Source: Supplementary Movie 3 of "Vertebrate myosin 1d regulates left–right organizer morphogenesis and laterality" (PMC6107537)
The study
The authors made zebrafish lacking myosin 1d (myo1d), including maternal-zygotic (MZ) mutants, and examined Kupffer's vesicle (KV), the fluid-filled, ciliated left–right organizer of the embryo, and left–right patterning.

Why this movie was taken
It is the wild-type control for the KV fluid flow test; a companion movie shows a myo1d MZ embryo. FITC fluorescent microbeads (0.2 µm) were pressure-injected into the KV lumen of a live embryo at the eight-somite stage, about when KV function is assessed. Single panel: DIC image (grey, tissue and KV outline) merged with the FITC channel (green, beads). The beads are tracers of the fluid; green does not mark cells. Filmed with a ×40 water objective. The methods state 2000 frames at 100 frames/s, but this file has fewer frames, so its real time scale is uncertain. No clock, scale bar, labels or embryo orientation are visible in the two frames seen. The last frame is much darker overall; the reason is not stated.

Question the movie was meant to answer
How, if at all, do the beads move inside the KV of a wild-type embryo?

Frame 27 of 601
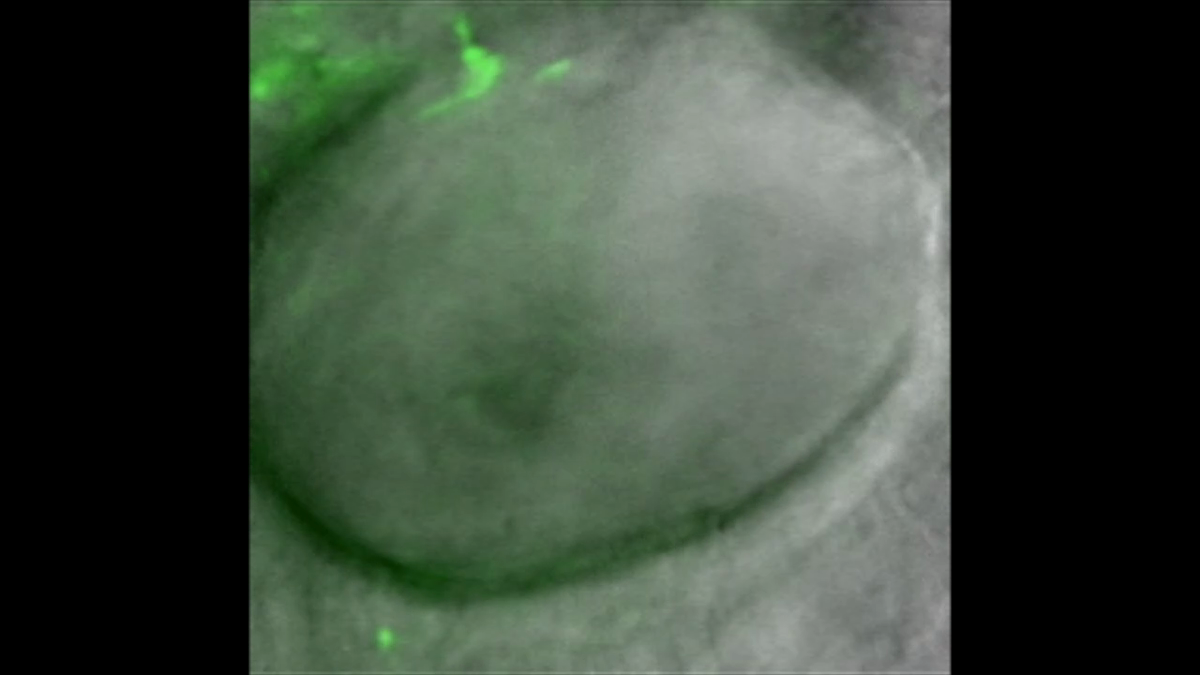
Kupffer's vesicle is a closed sac of epithelial cells around a fluid-filled lumen, and here it is well inflated, with a smooth, rounded wall enclosing a broad cavity. In zebrafish generally, the lining cells pump chloride into the lumen through CFTR and water follows, swelling the sac. Most of these cells carry a single motile cilium that rotates at tens of beats per second. Because the cilia are tilted and packed more densely in the anterior-dorsal region, their combined beating drives a net circulation, counterclockwise in dorsal view and stronger on one side. Cells on the left respond, probably through Pkd2-dependent calcium signals, and lower *dand5*, which frees Nodal (*southpaw*) signalling on that side.

The beads have no motility of their own, so sustained circling would report cilia-driven flow, the wild-type benchmark for the myo1d mutant. In this frame the brightest beads form clumps at the vesicle margin and in tissue outside it, probably stuck or leaked during injection. The lumen shows only a faint, uneven bead haze, which may include out-of-focus light. Elongated signals near the wall could be aggregates or beads smeared by motion. The cilia are not resolved, and one frame cannot establish flow or its direction.

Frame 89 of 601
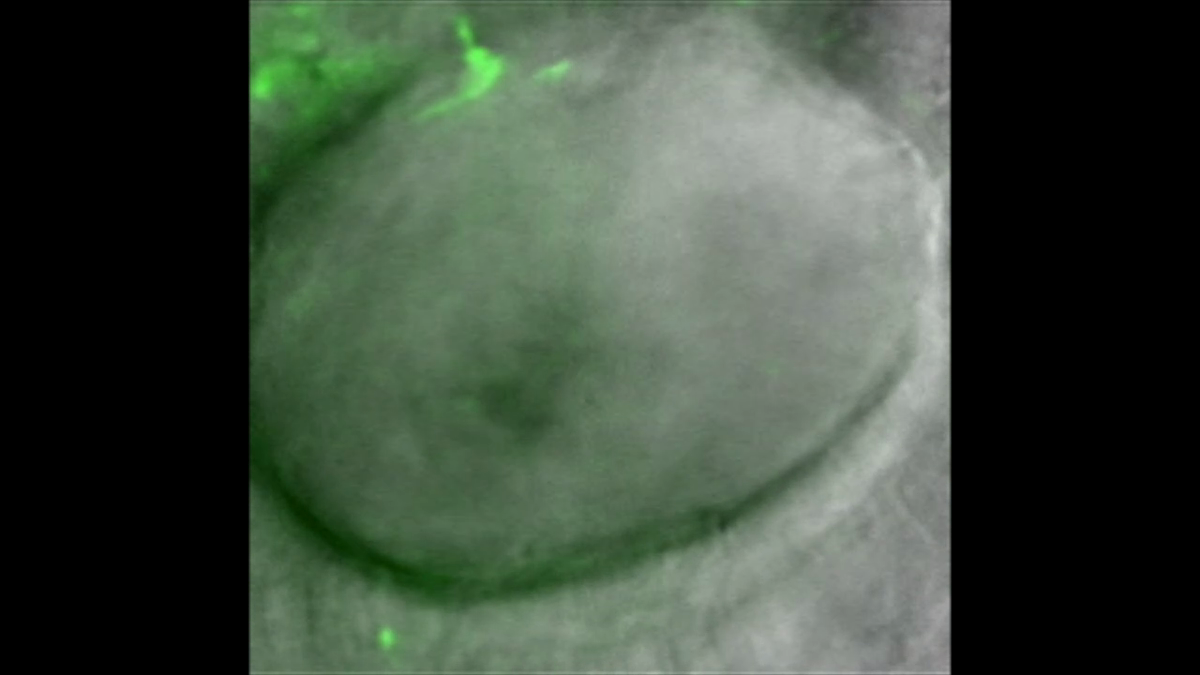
Fluid in Kupffer's vesicle carries a bead persistently in one direction, the first sign of directed flow. A faint blur beside the dark central patch sharpens into a bead by about frame 45, moves outward and round toward the end of the vesicle that runs out of the field, and fades near frame 61. It covers about 16% of the visible width in 26 frames, turning clockwise as filmed about the vesicle's middle. For an 80 µm vesicle that is roughly 50 µm/s at 100 frames per second, or 15 µm/s if the 601 frames span the stated 20 s. Diffusion should move a 0.2 µm bead only 2–3 µm in this time, so beating cilia probably drive it. It is one faint bead, and unknown orientation prevents a match to the expected dorsal-view direction.

An unlabelled particle close to the lower wall creeps slowly, ending slightly against that sense; it may be held near the ciliated surface. Other specks are too brief to follow. The bright clumps at the margin and outside keep their positions and shapes, so the elongated ones, which I earlier thought might be motion smears, are stuck aggregates whose stillness does not show a stagnant lumen.

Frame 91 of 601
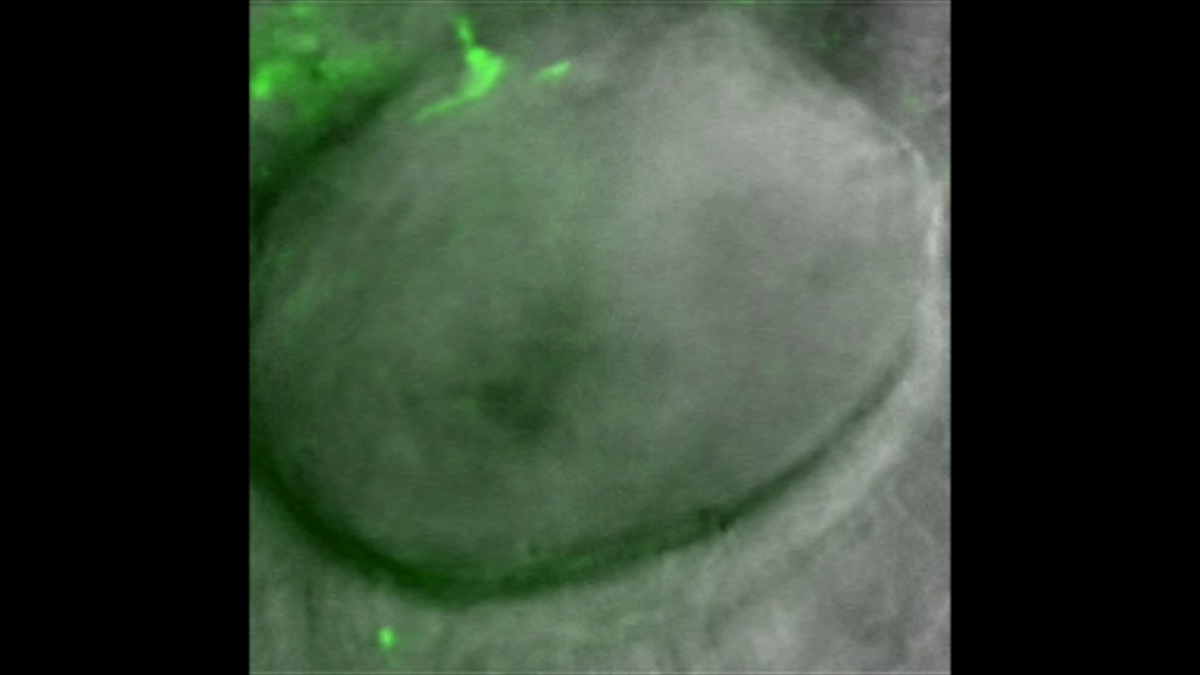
Kupffer's vesicle does not visibly change over these two frames: the wall keeps its contour, the stuck aggregates stay in place, and no tracer makes a resolvable move. The faint speck beside the dark central patch weakens, while the one in the opposite half of the lumen stays almost where it was. A bead leaving focus could explain the first, but both are close to the noise, so neither shows flow. The slight greying of the lumen and wall is probably an illumination change rather than a tissue response.

This stillness is uninformative. If the file kept the stated 100 frames per second, only about 20 ms passed, less than one turn of a cilium beating at 30–40 Hz, as reported in other zebrafish work. At typical vesicle flow speeds of roughly 10 µm/s, a bead would travel only about 0.2 µm, no farther than diffusion could carry it.

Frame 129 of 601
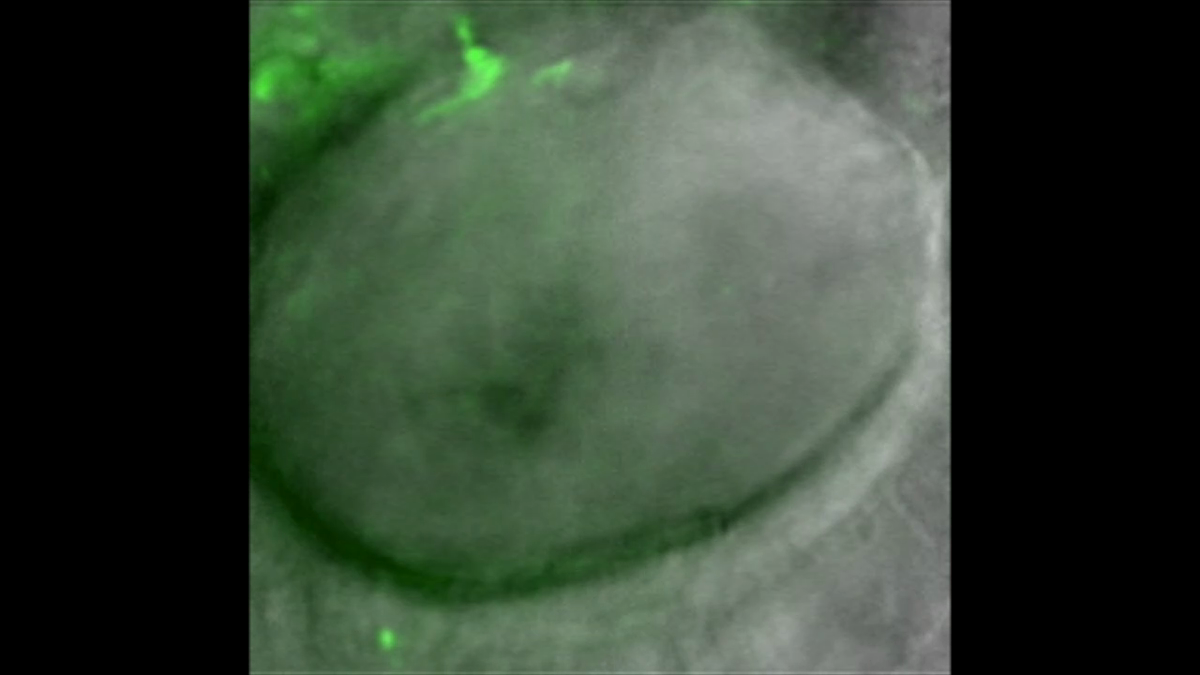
Fluid in Kupffer's vesicle moves tracers unevenly, with jostling followed by short directed runs. The faint speck I judged close to noise at frame 91 was a real bead: it sharpens in the same part of the cavity and shifts back and forth within about 2% of the vesicle's width until about frame 111. It then travels inward and clockwise as filmed by about 4% in six frames before it is lost. For an 80 µm vesicle that late run is roughly 55 µm/s at 100 frames per second, or 17 µm/s if the file spans 20 s.

At the opposite end of the lumen a fainter bead drifts outward and slightly clockwise by about 5% over some 20 frames. Another weak speck lies nearer the vesicle's middle in the current frame; with no continuous path joining them, it could be the first bead or another entering focus.

The early reversals fit Brownian jostling, or a local eddy beside a beating cilium, and movement in depth would explain the changing sharpness. The wall and stuck aggregates hold position, so these shifts are not whole-embryo drift.

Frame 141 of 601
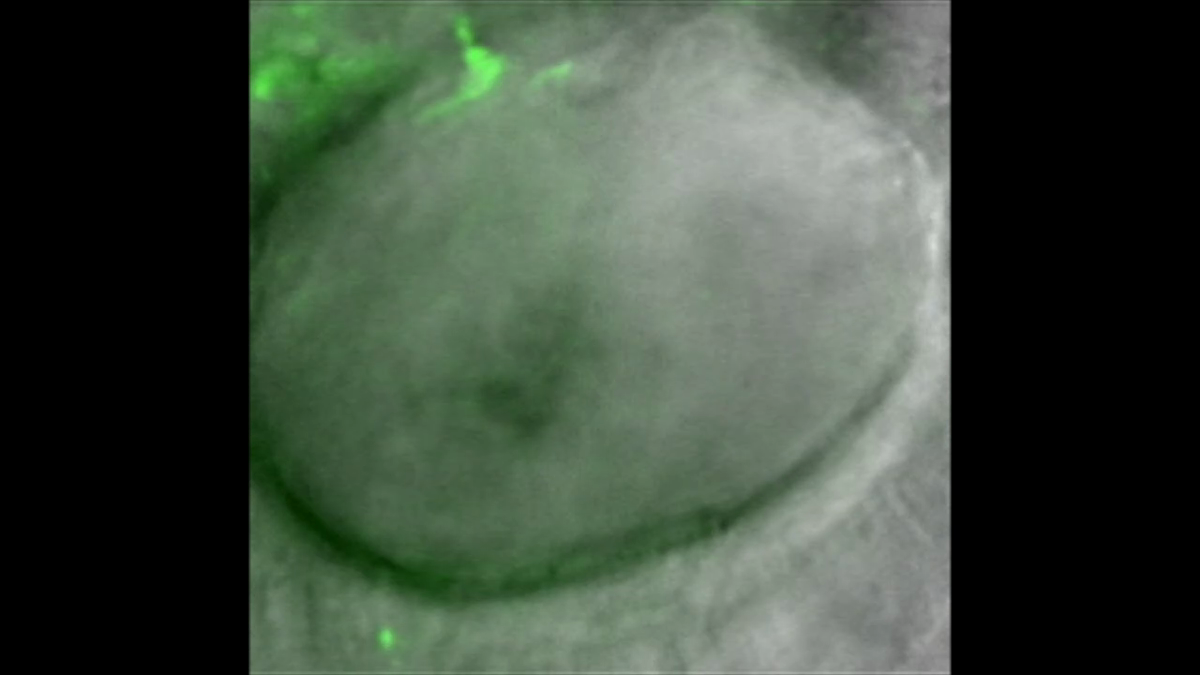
A single bead drifts through the lumen fluid, but its path is too short and wandering to show cilia-driven circulation by itself. The weak speck noted last time nearer the vesicle's middle proves to be a real tracer: it brightens, stays traceable through most of this interval, and nearly disappears by the current frame, probably by leaving the focal plane. It first edges toward one wall, then turns back while creeping toward the vesicle's centre, for a net shift of about 2% of the vesicle's width.

If the vesicle is roughly 80 µm across and filming was at 100 frames per second, that is about 1.5–2 µm in 0.1 s. Brownian motion would usually carry a 0.2 µm bead about 1 µm in that time, and flow of 10–20 µm/s would carry it about this far, so distance alone cannot clearly separate them; the change of heading leaves room for jostling, while the steady inward component suggests some flow. The vesicle wall and stuck aggregates hold still, so the bead is moving relative to the embryo.

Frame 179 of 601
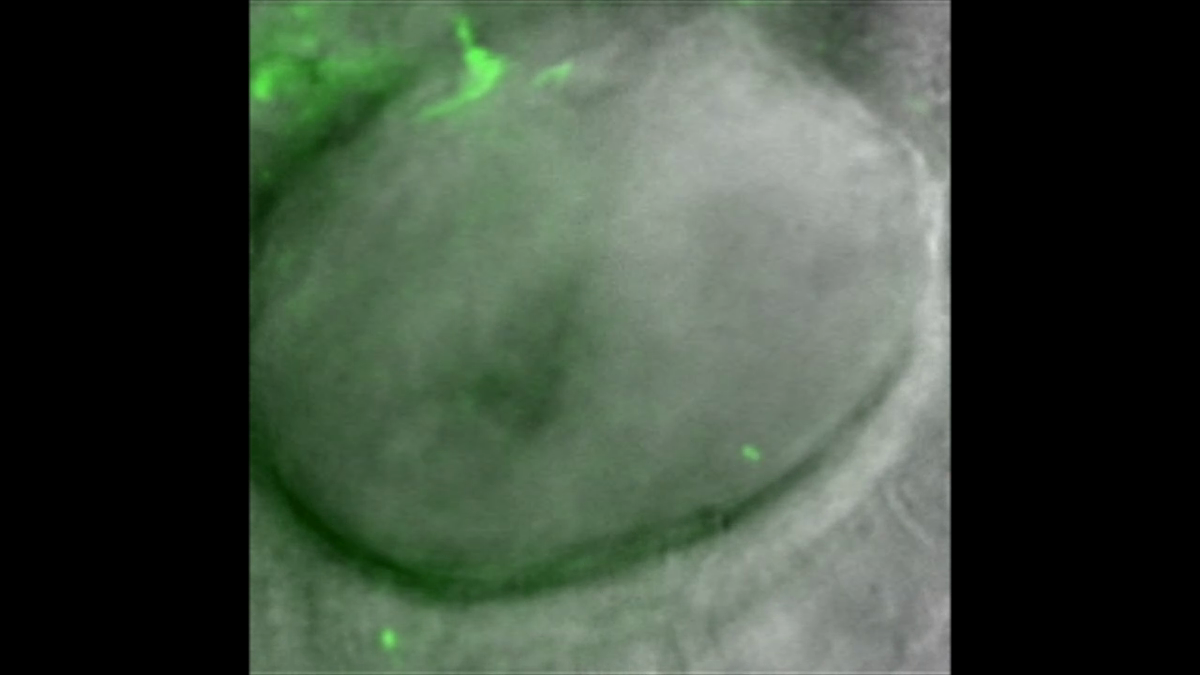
Fluid in Kupffer's vesicle now carries a bright tracer a long way along the curved wall, the clearest directed flow so far. A bead, first a faint blur, sharpens as it enters focus, then travels along the inside of the wall, covering about an eighth of the vesicle's width while sharp and nearly a fifth counting its blurred start. It steps back briefly as it comes into focus, then slows midway and speeds up again without a sustained reversal. Diffusion should move a 0.2 µm bead only a few micrometres in this time, so the combined beating of the lining cilia probably drives it; the uneven pace may reflect local cilia or travel in depth.

The arc runs clockwise as filmed, the same sense as the fainter bead seen in the opposite half of the lumen near the start, but with unknown embryo orientation it cannot be matched to the expected dorsal-view direction. Assuming an 80 µm vesicle, the bead moves at about 45 µm/s at 100 frames per second, or about 13 µm/s if these 601 frames span the stated 20 s. That does not yet show a full circuit.

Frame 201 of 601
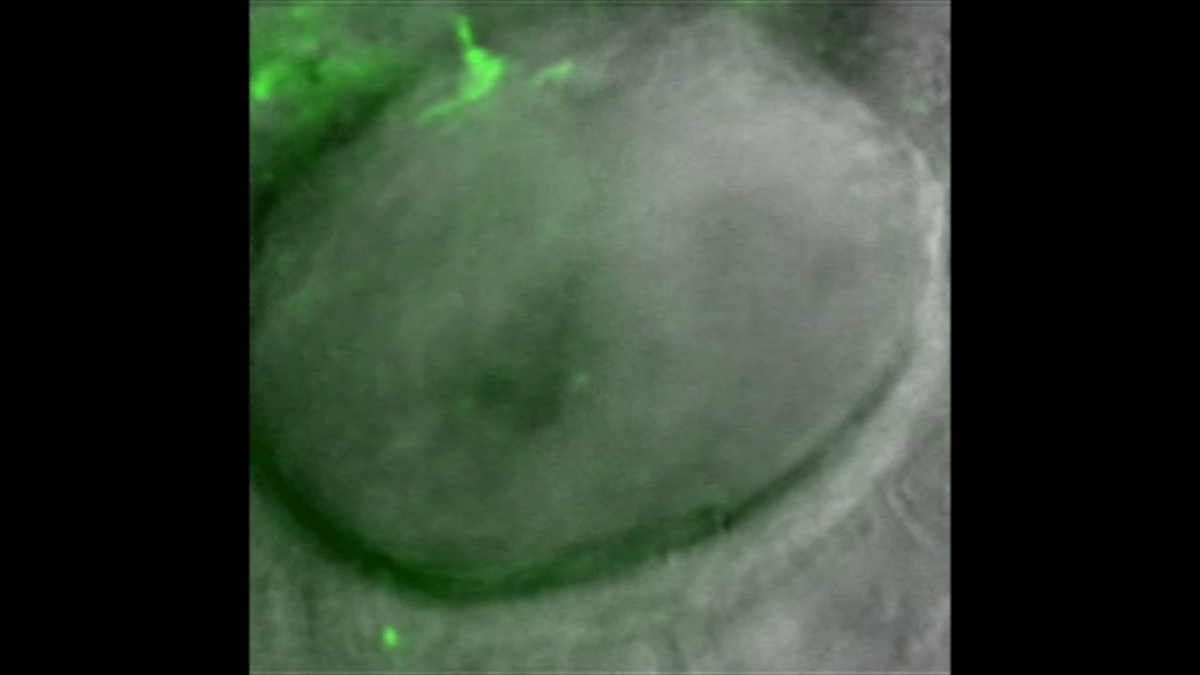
Cilia-driven flow in Kupffer's vesicle keeps carrying the same tracer clockwise as filmed, adding to the evidence for directed flow. The bead nears the wall, dims and disappears, then a faint signal farther along the wall probably marks it briefly back in focus before it is lost. If so, it has covered roughly another 6% of the vesicle's width without turning back, at a pace similar to before and again uneven. The fading suggests that it also moves in depth, where the fluid curves with the rounded wall.

While sharp, the tracer looks elongated, and its long axis changes angle without consistently following its path. That favours a small bead cluster turning in sheared fluid near the wall over simple motion smear, though a local ciliary eddy could also make it wobble.

The weak speck now beside the dark central patch is too far away to be this tracer, so it is probably another bead entering focus. The circuit remains unproven.

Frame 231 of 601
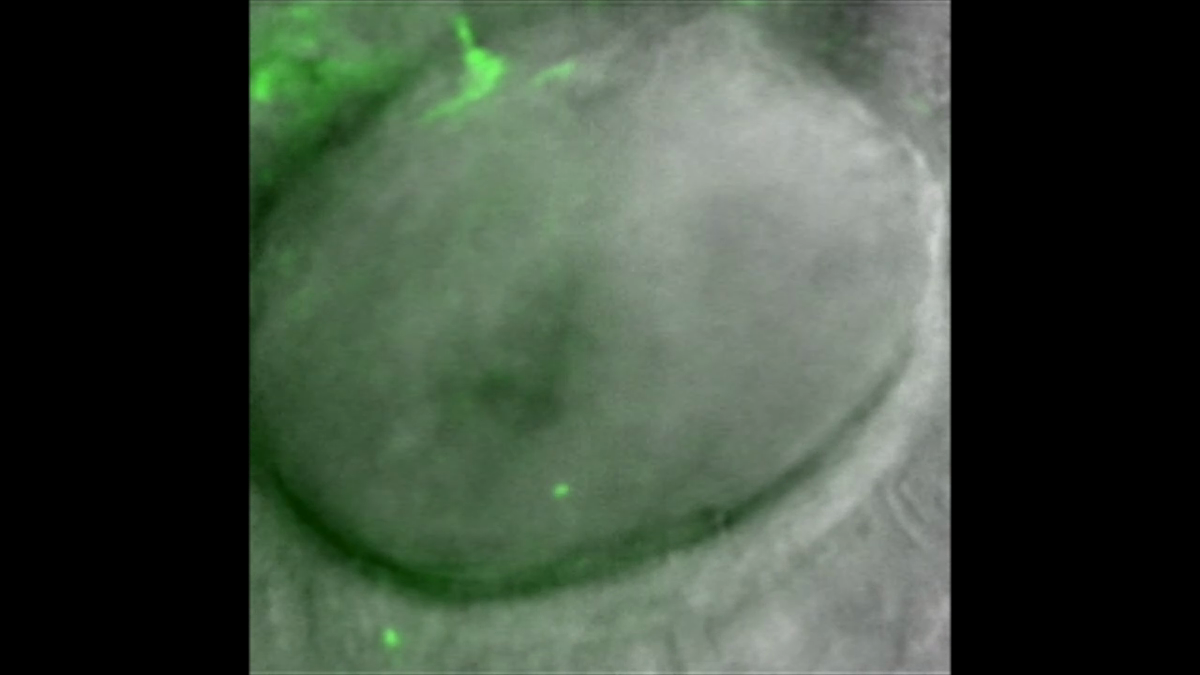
Cilia-driven flow sweeps a tracer along another stretch of the Kupffer's vesicle wall, again clockwise as filmed. The bead enters focus as a faint blur, sharpens, and moves steadily along the inner side of the lower wall without reversing, covering about a tenth of the vesicle's width in roughly 15 frames. Its pace is uneven, and it drifts slightly away from the curving wall, as it might in a three-dimensional flow.

For an 80 µm vesicle that is about 8 µm: roughly 50 µm/s at 100 frames per second, or 16 µm/s if the file spans 20 s. Both are close to the earlier estimates, and diffusion would account for only about 1–2 µm. The bead's outline changes from tilted to flattened to compact, again fitting a small tumbling cluster or changing focus.

Farther along the same wall, a fainter bead goes the same way by about 5% of the width between frames 211 and 219, so two stretches of wall carry fluid clockwise at once. The weak speck beside the dark patch drifts slightly and fades early. No continuous track links these beads, so a full circuit is still unproven.

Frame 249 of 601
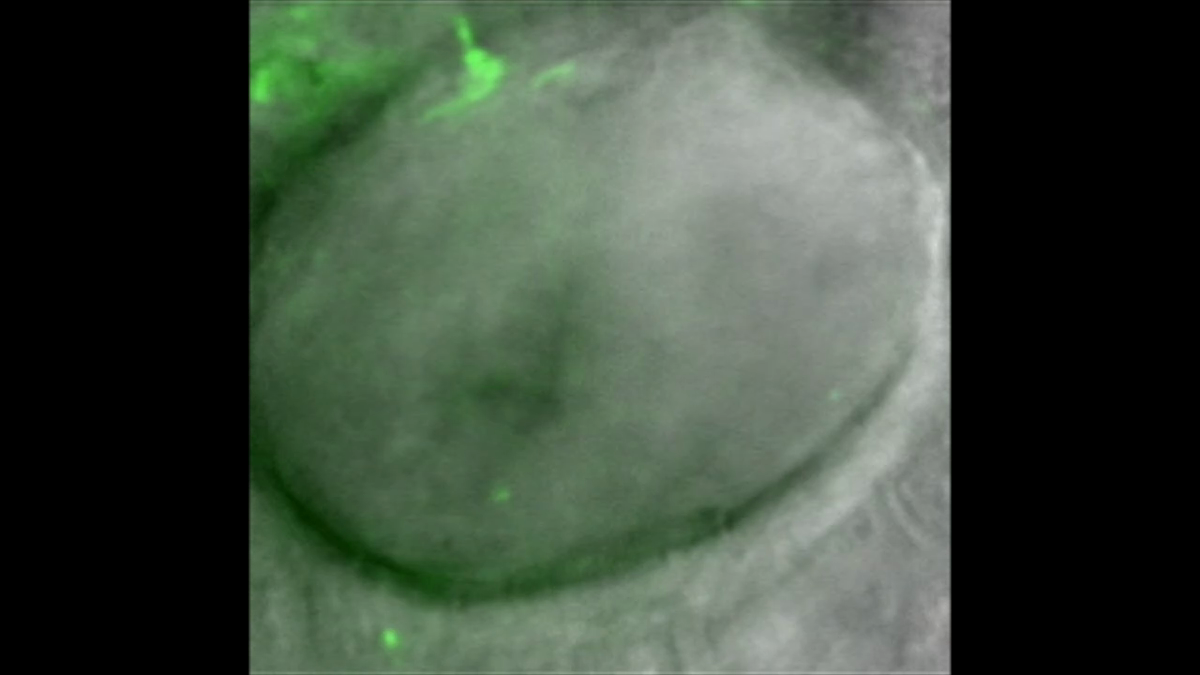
Cilia-driven flow keeps carrying the bead clockwise as filmed, and a tracer on the far side may now show the same circulation there. The first bead stays well inside the lower wall and advances about 9% of the vesicle's width without turning back. It moves fastest early, then at a slower, steadier pace, blurring and partly sharpening again, probably as it drifts in depth. For an 80 µm vesicle that is about 40 µm/s at 100 frames per second, or 12 µm/s if the file spans 20 s. Its small sideways wobble could be jostling, tumbling or local ciliary stirring.

A weak speck appears near the wall on the far side, fades, and is visible again farther along in the current frame. If it is one bead, it too went clockwise, at a similar or somewhat higher speed, which would favour a vesicle-wide circulation over one local eddy. The gap in its track leaves this tentative, and no bead has completed a circuit.

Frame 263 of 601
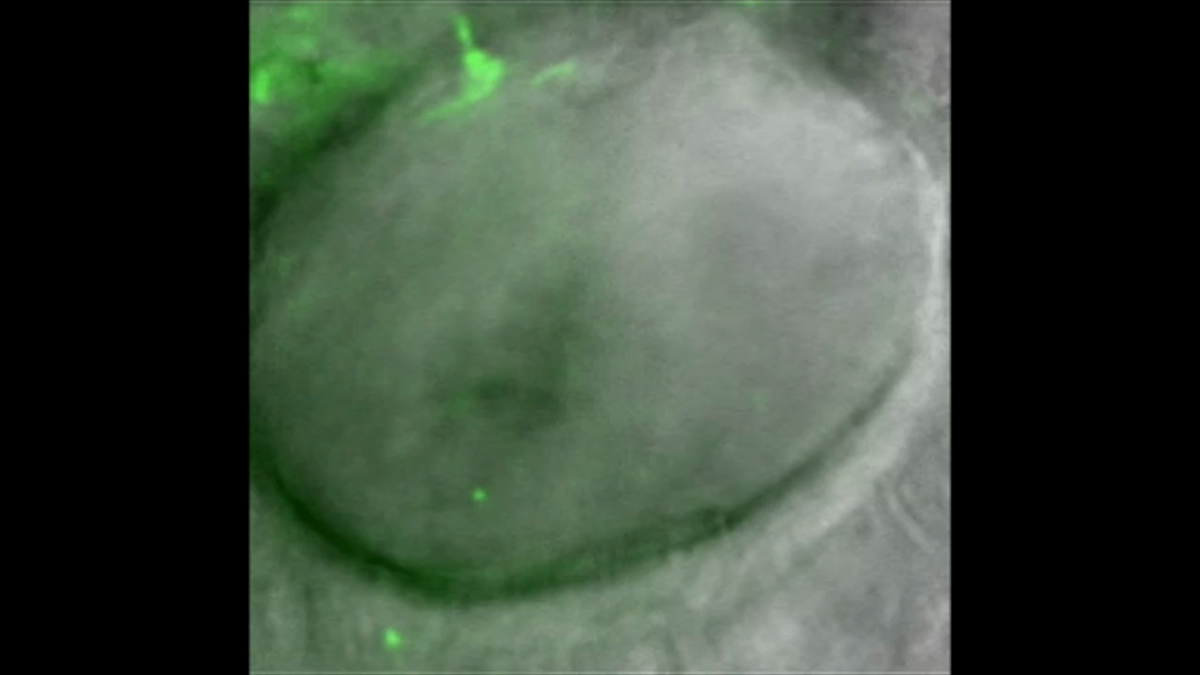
Flow in Kupffer's vesicle now looks less uniform: one tracer slows and turns, while another moves quickly through the fluid farther from the wall. The first bead continues clockwise as filmed but veers inward and blurs, then comes back toward the wall and sharpens, ending only about 3% of the vesicle's width from its start. That sideways loop, about 2 µm for an 80 µm vesicle, could reflect a local ciliary eddy, travel in depth or partly diffusion.

On the far side, a bead seen over the second half of the interval moves steadily obliquely inward and clockwise, covering about 6–7% of the width in 7 frames. That is roughly 75 µm/s at 100 frames per second, or 23 µm/s if the file spans 20 s, too far for diffusion. It supports circulation beyond one region. Its link to the earlier speck by the wall is weaker than I suggested: it vanishes, and joining them requires an inward jump. The stuck aggregates stay still, so tissue drift is not responsible. No circuit is completed.

